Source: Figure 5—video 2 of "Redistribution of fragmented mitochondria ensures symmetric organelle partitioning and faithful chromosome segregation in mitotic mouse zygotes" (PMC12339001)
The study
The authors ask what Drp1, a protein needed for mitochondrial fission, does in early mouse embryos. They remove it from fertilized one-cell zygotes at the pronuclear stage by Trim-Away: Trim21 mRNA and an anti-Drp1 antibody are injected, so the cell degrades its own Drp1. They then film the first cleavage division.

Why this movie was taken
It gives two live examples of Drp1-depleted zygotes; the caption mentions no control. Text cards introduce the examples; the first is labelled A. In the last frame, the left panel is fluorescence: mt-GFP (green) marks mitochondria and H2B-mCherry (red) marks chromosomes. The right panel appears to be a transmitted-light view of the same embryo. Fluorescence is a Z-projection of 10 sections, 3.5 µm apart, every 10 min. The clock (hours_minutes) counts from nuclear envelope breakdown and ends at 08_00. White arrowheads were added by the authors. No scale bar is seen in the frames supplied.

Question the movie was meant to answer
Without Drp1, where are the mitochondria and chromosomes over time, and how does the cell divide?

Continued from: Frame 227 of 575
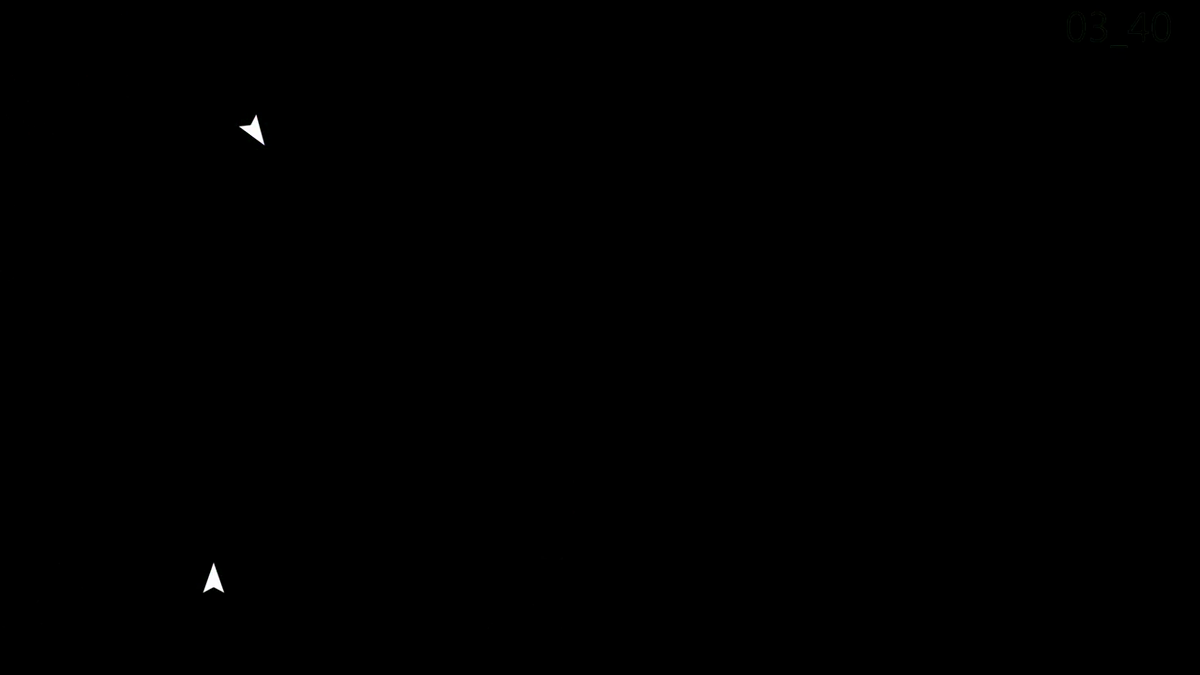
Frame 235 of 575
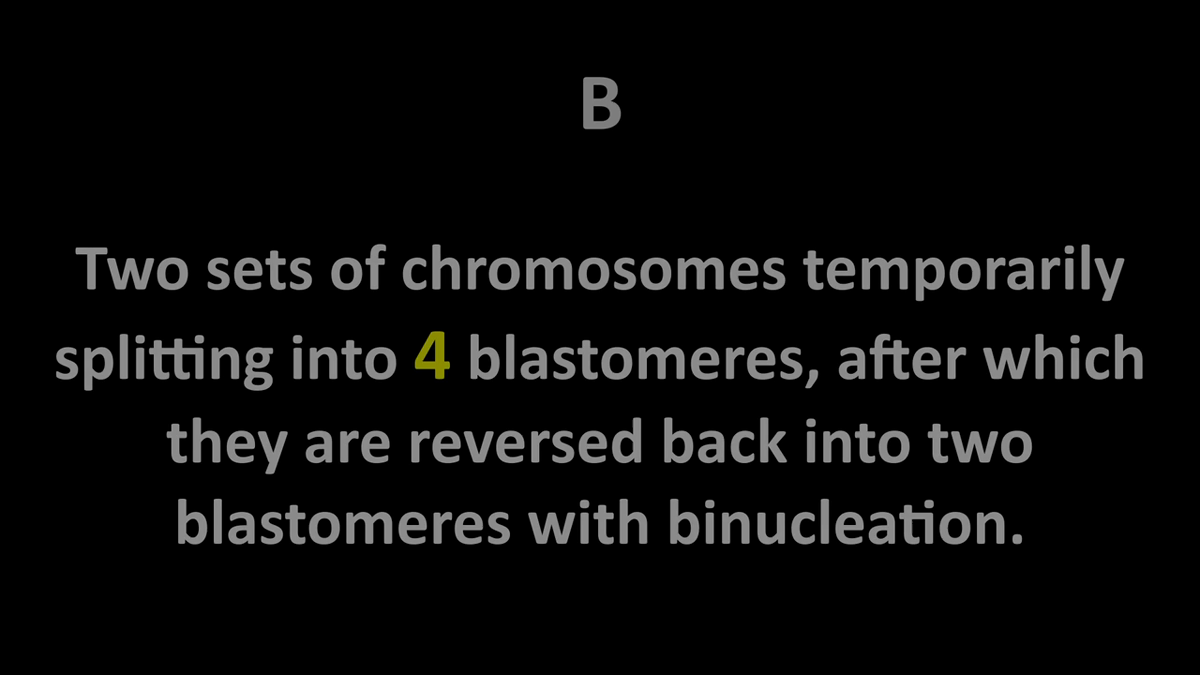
No embryo is in view, so example B's state cannot yet be judged. Its card gives the authors' reading: this second Drp1-depleted zygote briefly forms four blastomeres, then returns to two binucleate ones. If so, it shares its end state with example A but makes one more temporary cell, which would suggest a graded version of the same fault.

A possible explanation is that two parental spindles stay apart and both are cut by a lasting furrow, while extra furrows form between non-sister sets in both halves rather than one. Without a central spindle to anchor them, those extra furrows would probably regress. A single four-poled spindle could look similar.

Which furrows hold matters genetically: if they separate sister sets, each blastomere keeps one nucleus from each parent; if they separate the two parental genomes, each would hold two nuclei of one parental origin. The coming frames should be checked for whether the two chromosome groups ever meet, which sets are sisters, and where mitochondria lie between them.

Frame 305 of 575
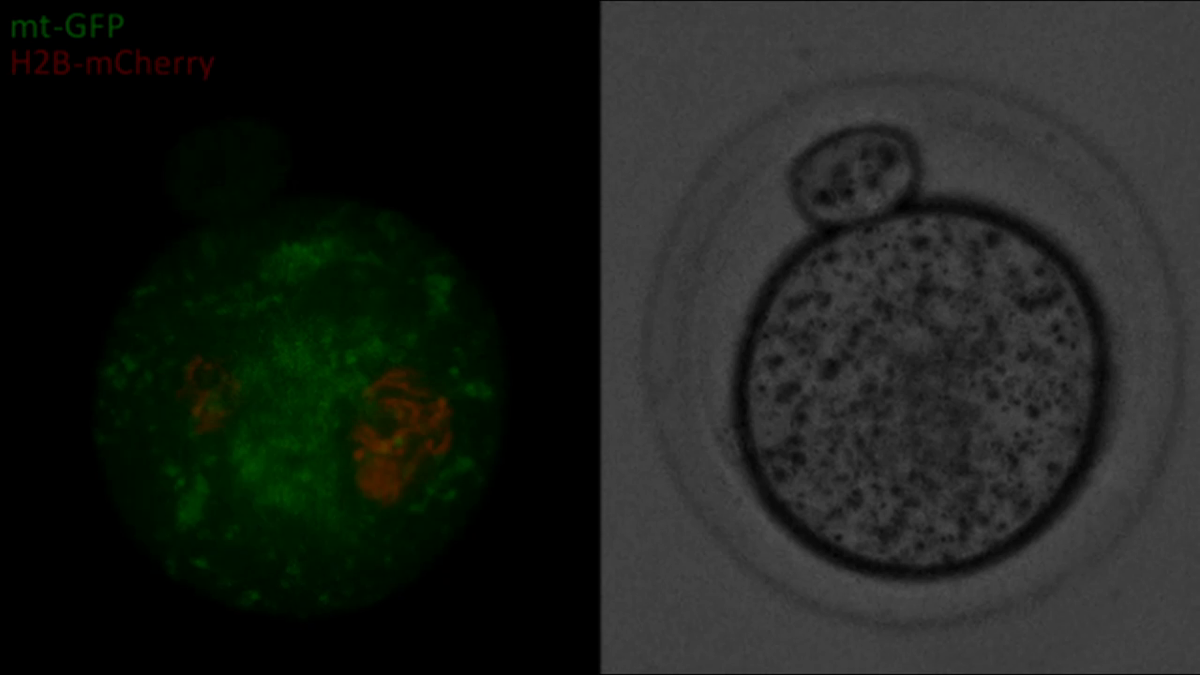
Example B's zygote is entering mitosis with its chromosomes in two distant groups, their centres about half a cell diameter apart. H2B-mCherry shows condensed, tangled threads still arranged in roughly rounded territories, and transmitted light shows no clear pronuclear outline. This fits the maternal and paternal genomes just after nuclear envelope breakdown, although the clock is not visible yet. Mouse pronuclei normally move to the cell centre and lie side by side before breakdown, so these two probably failed to complete that approach. The smaller, fainter group may be the maternal genome, which usually occupies the smaller pronucleus, or may lie partly outside the imaged depth.

Mitochondria form a broad mt-GFP mass between the groups, with bright clusters scattered through the outer cytoplasm, as expected without fission. Both groups sit at the mass's edges, unlike example A, where one was embedded. That placement fits obstruction, but the mitochondria may simply have gathered where pronuclei were absent.

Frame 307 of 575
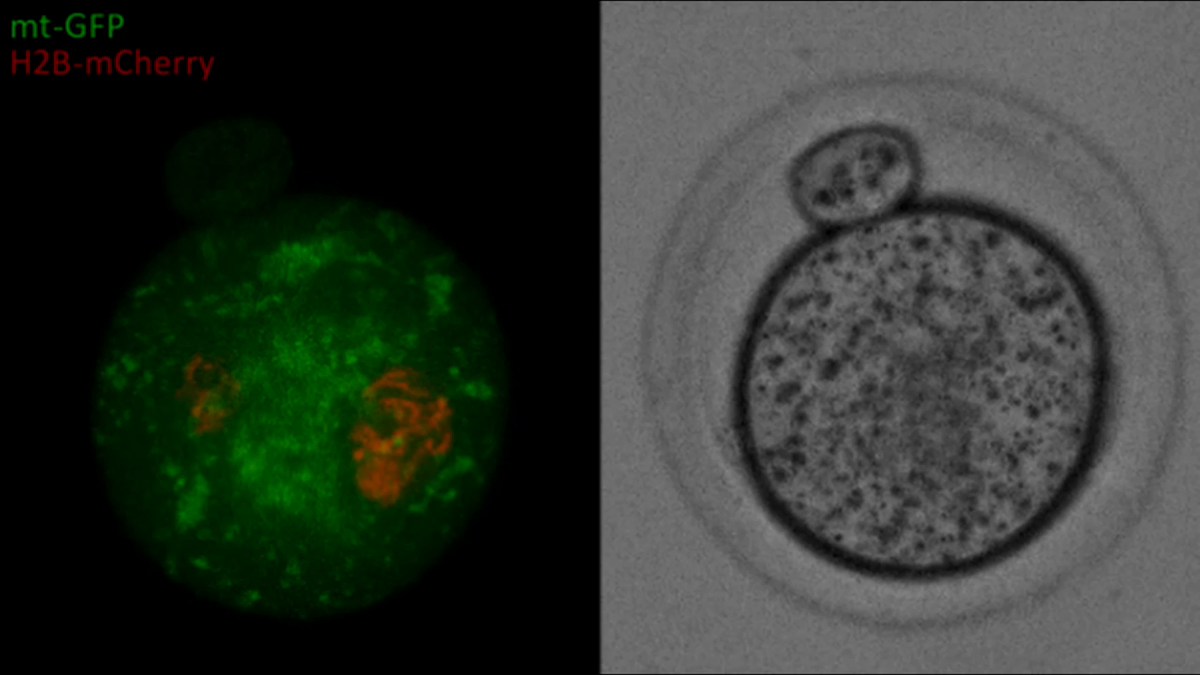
Example B's zygote has not visibly changed. The two chromosome groups, the mitochondrial mass between them and the round, unfurrowed cortex all hold their positions while the picture fades in. This is probably a single time point, so the brightening does not report more condensation or more mt-GFP, and it cannot show whether the groups are stalled or approaching.

The clearer view adds a little on parental origin. The smaller H2B-mCherry group lies closer to the large polar body than the other group does. In mouse zygotes the maternal pronucleus forms near the second polar body, so this modestly supports the smaller group being maternal. The support is weak, because pronuclei migrate and this could be the first polar body. The polar body shows only a faint, diffuse signal in the mt-GFP channel, possibly autofluorescence, and no obvious H2B-mCherry, so both labelled groups belong to the zygote itself.

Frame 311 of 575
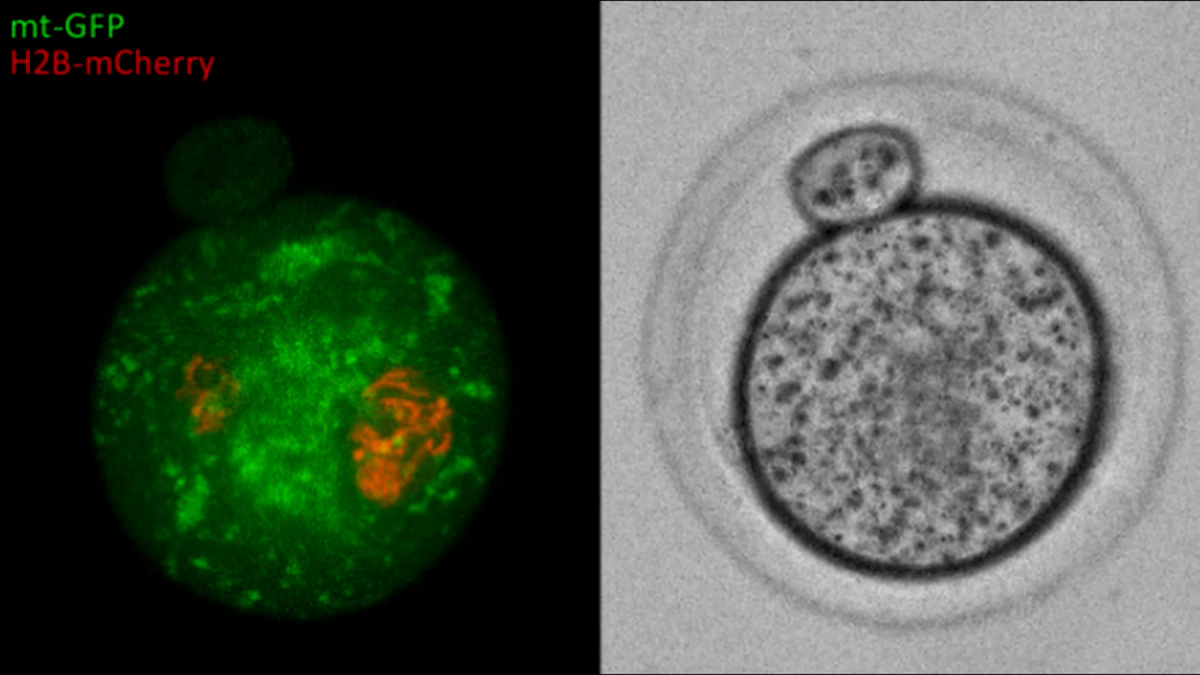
Example B's zygote has not visibly changed. Both chromosome groups, the mt-GFP-rich mass between them and the round cortex stay in place as the fade-in continues, so this is probably still the same time point and says nothing about whether the genomes are stalled.

The clearer view does bear on what separates them. In transmitted light the middle of the cell looks more finely granular, while the coarse dark granules are spread mainly around it. This fits a real, organelle-crowded region matching the mt-GFP mass, though the two views may not show the same depth. Because the fluorescence is projected through about 30 µm, the half-diameter gap between the groups is a minimum distance, and some mitochondria that seem to lie between them could be above or below. If the mass is an obstacle, the groups should stay apart or have to go around it; if they pass straight through, obstruction becomes less likely, as in example A.

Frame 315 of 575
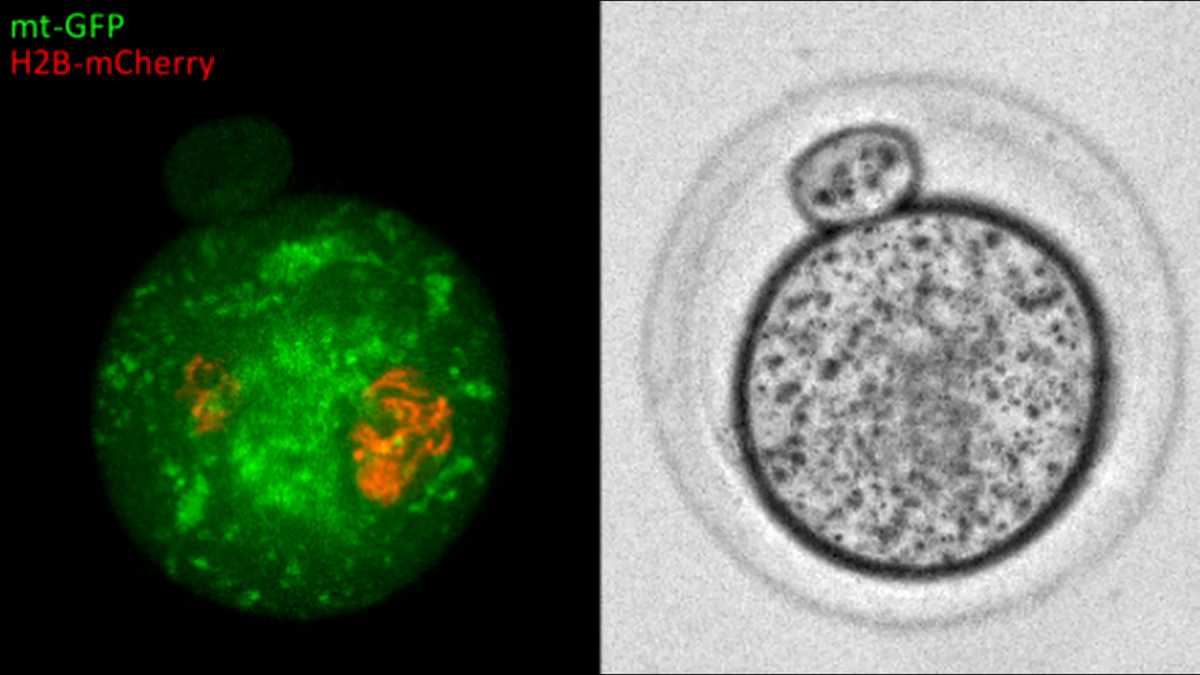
Example B's zygote has not visibly changed. Both chromosome groups, the mt-GFP-rich mass between them and the unfurrowed cortex hold their positions while the picture finishes fading in, so this is probably still the same time point and cannot show whether the groups are stalled or approaching.

The fully bright view helps with stage. In the larger group, H2B-mCherry shows long, curved threads looping around darker gaps, so the chromosomes are condensed but not yet short rods or gathered on a plate. This fits the very start of prometaphase, when chromosomes still keep the layout they had inside the pronucleus and spindle microtubules have probably not yet rearranged them. The wide gap therefore probably dates from before nuclear envelope breakdown, rather than from a spindle pulling the groups apart. That points to incomplete pronuclear approach, but the earlier migration was not shown, so whether mitochondria caused it remains a guess.

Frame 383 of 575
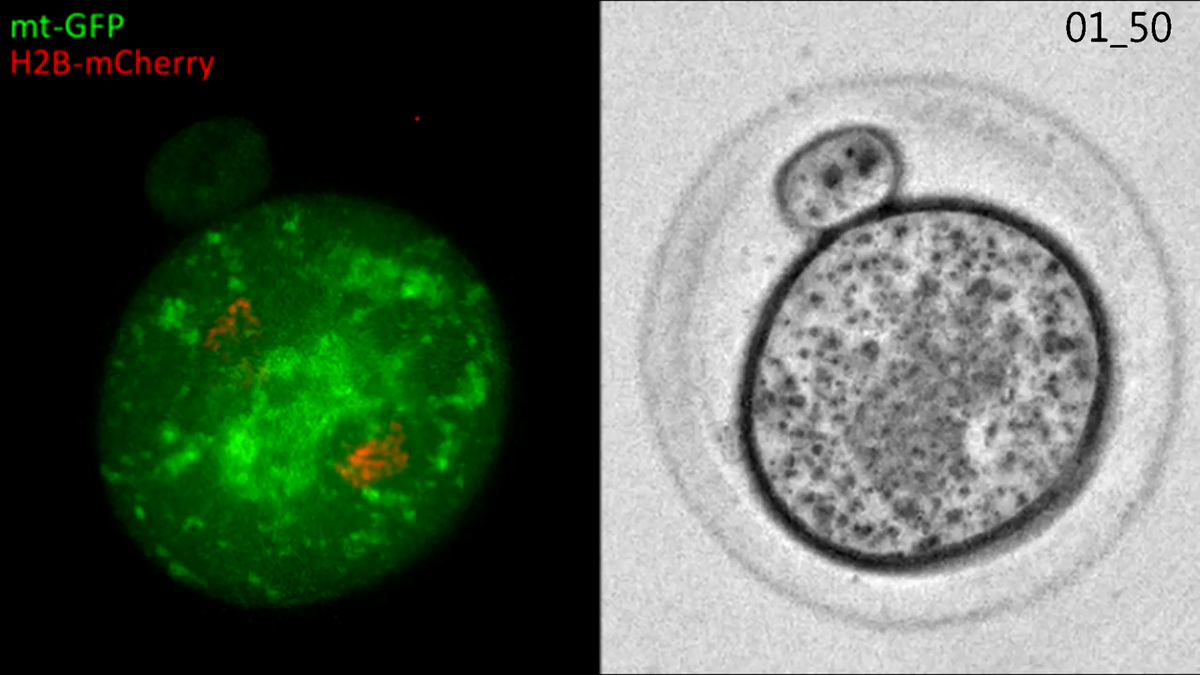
Example B's zygote went through prometaphase with its two genomes still apart, and by 01_50 at least one set appears to be entering anaphase. Within 10 minutes of nuclear envelope breakdown, the H2B-mCherry threads collapsed into compact clusters, then resolved into short rods by 00_40. The larger group became a loose, plate-like band, while the smaller spread into a rosette by 01_00, probably a plate seen nearly end-on. Between 01_30 and 01_50 the rosette gave way to an arc and a fainter patch, probably separating sisters, though tilting could mimic this. The larger group only reoriented visibly.

A zone poor in mitochondria and granules cleared around the larger group, which fits its own spindle excluding organelles. Two independent spindles are therefore more likely here than one shared array. Unlike example A's groups, these never met, and the mt-GFP mass stayed between them. This fits obstruction, but two spindles that simply started too far apart would behave the same way. The cell is slightly elongated but unfurrowed.

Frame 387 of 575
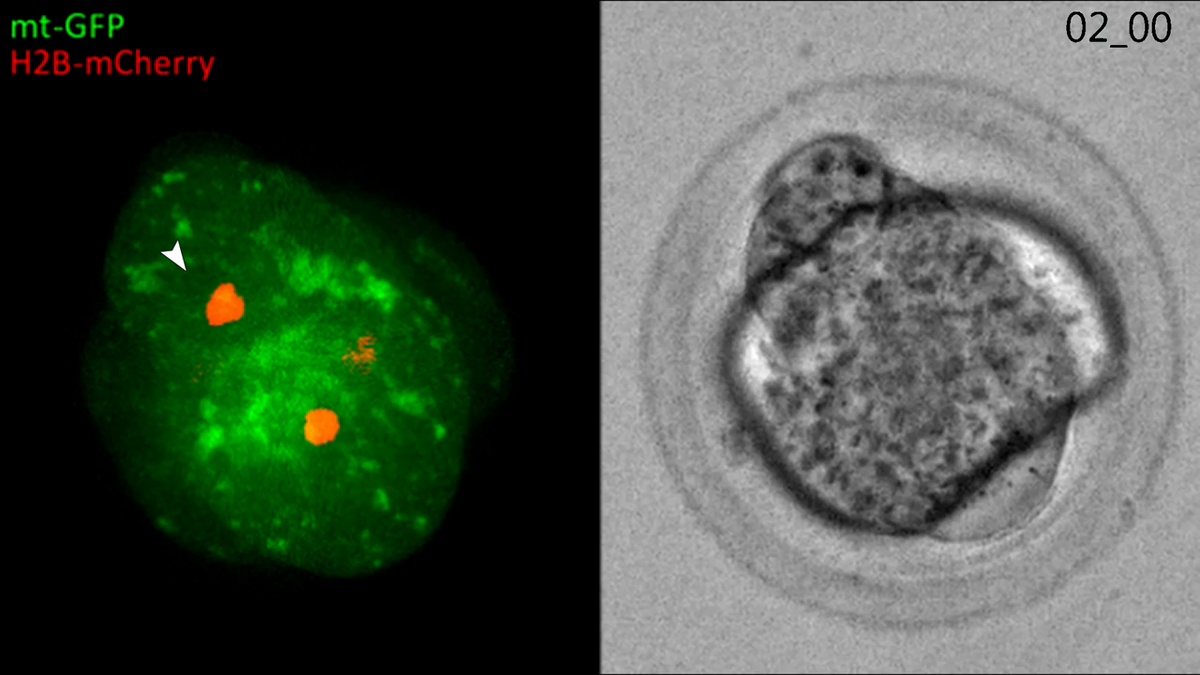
Example B's zygote segregated its chromosomes and began cleaving along several directions within 10 minutes. H2B-mCherry now shows two compact, bright masses, a smaller broken patch to one side and a barely visible trace opposite it, where 01_50 showed a loose band and the arc with its fainter patch. This probably means four sets from two nearly simultaneous anaphases, with the two weak ones mostly outside the imaged depth, though a four-poled spindle or lagging chromosomes could also give extra bodies.

The cortex has furrowed into lobes: one bulges beneath the polar body, another opposite it, and two broader ones lie across that axis. Their differing focus suggests the two pairs sit at different depths, as expected if two spindles lie crosswise and each instructs the cortex. Complete separation into four cells is not yet shown.

The central mt-GFP mass remains between the bright sets and has not been clearly partitioned, so its position still fits, but does not prove, obstruction.

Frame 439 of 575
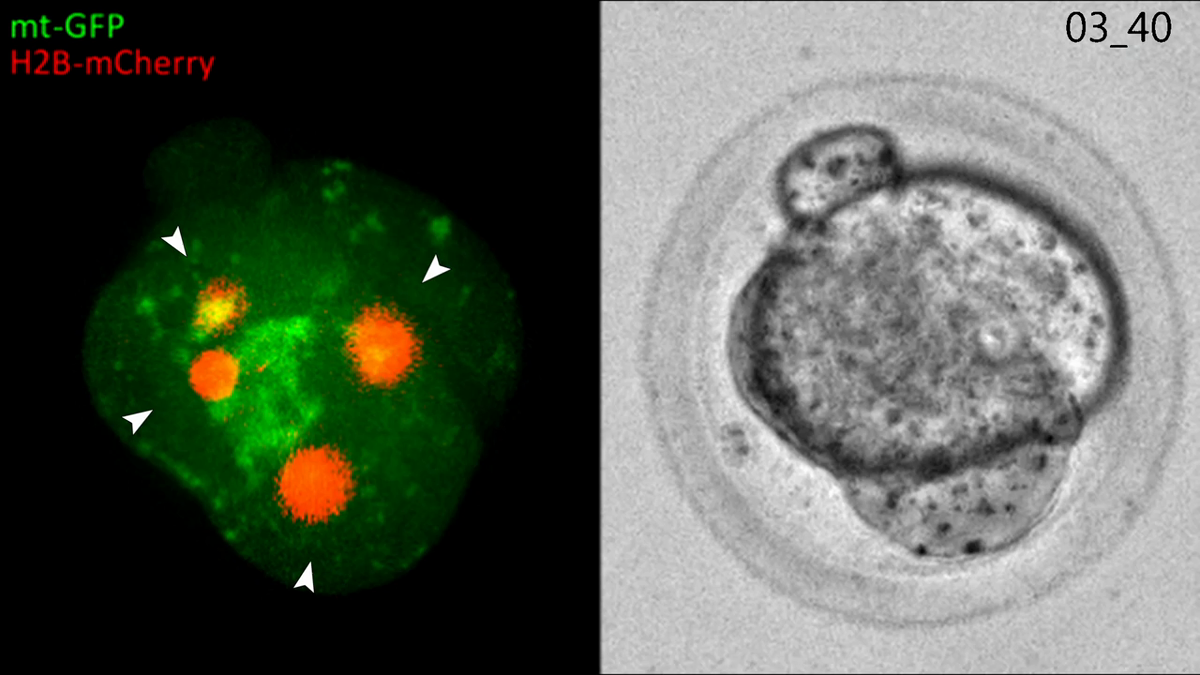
Example B's zygote cut itself deeply into four lobes, then lost most of that division, ending as what looks like two blastomeres lying partly one over the other. At 02_10 four clefts separated the lobes, with one H2B-mCherry set associated with each. By 02_30 the clefts were flattening and at 02_40–03_10 the cortex was irregular. By 03_40 the upper cell had rounded up, while the lower one still bulged as a separate lobe. Such regression implies the lobes were probably still joined, their furrows perhaps lacking stable midzone microtubules. The lobes seem to have merged in two pairs, each from lobes at the same depth, while the boundary between depths persisted.

All four sets rounded and enlarged into nuclei, as expected of decondensation after anaphase. One pair overlapped at 02_30–02_50 but was separate again by 03_00, so this was projection overlap, not fusion. The other two reached about twice the projected area, though depth or cytoplasmic environment could explain that. The fourth set's clear appearance supports my two-anaphase reading. Which nuclei share a blastomere, and their parental origin, remain uncertain.

The mt-GFP mass drew in only slightly, stayed between the nuclei and was never evenly shared among the lobes.

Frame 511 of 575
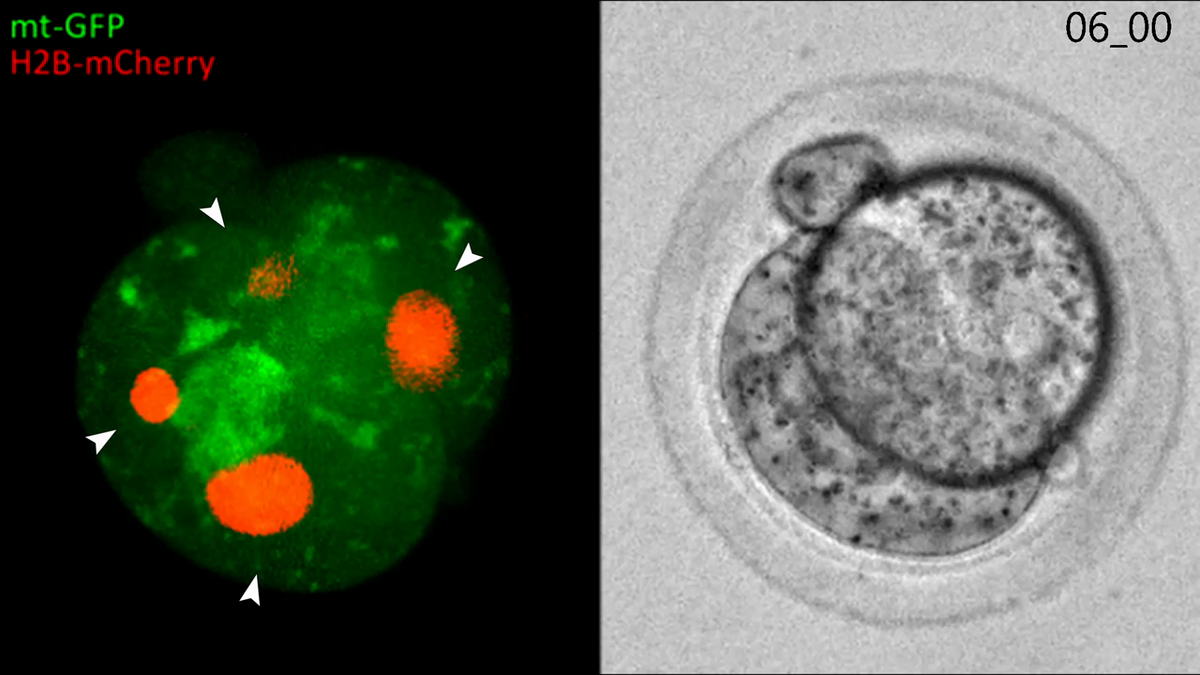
Example B's zygote has settled into two binucleate blastomeres, with no sign that the paired nuclei fuse. The last bulges of the lower blastomere relaxed into one curved outline only by about 04_50–05_00. The boundary between the cells held, so one division plane survived.

Nuclear positions now suggest who shares a cell. The left and lower nuclei overlie the lower blastomere's exposed crescent, while the right nucleus matches a clear nucleus-like area in the rounded one, with the faint fourth probably beside it. Each cell would then hold one large and one small nucleus, as expected if both genomes segregated across the surviving boundary. However, the fourth fades and partly returns, so its size is unreliable. All four dim together at 04_40 and recover ten minutes later, which is a lapse in imaging rather than nuclear breakdown. The lower nucleus swelled and became oval, probably from continued interphase import.

The densest mt-GFP mass lies between the lower blastomere's nuclei, with scattered clusters elsewhere, suggesting unequal mitochondrial inheritance, though overlap prevents certainty.

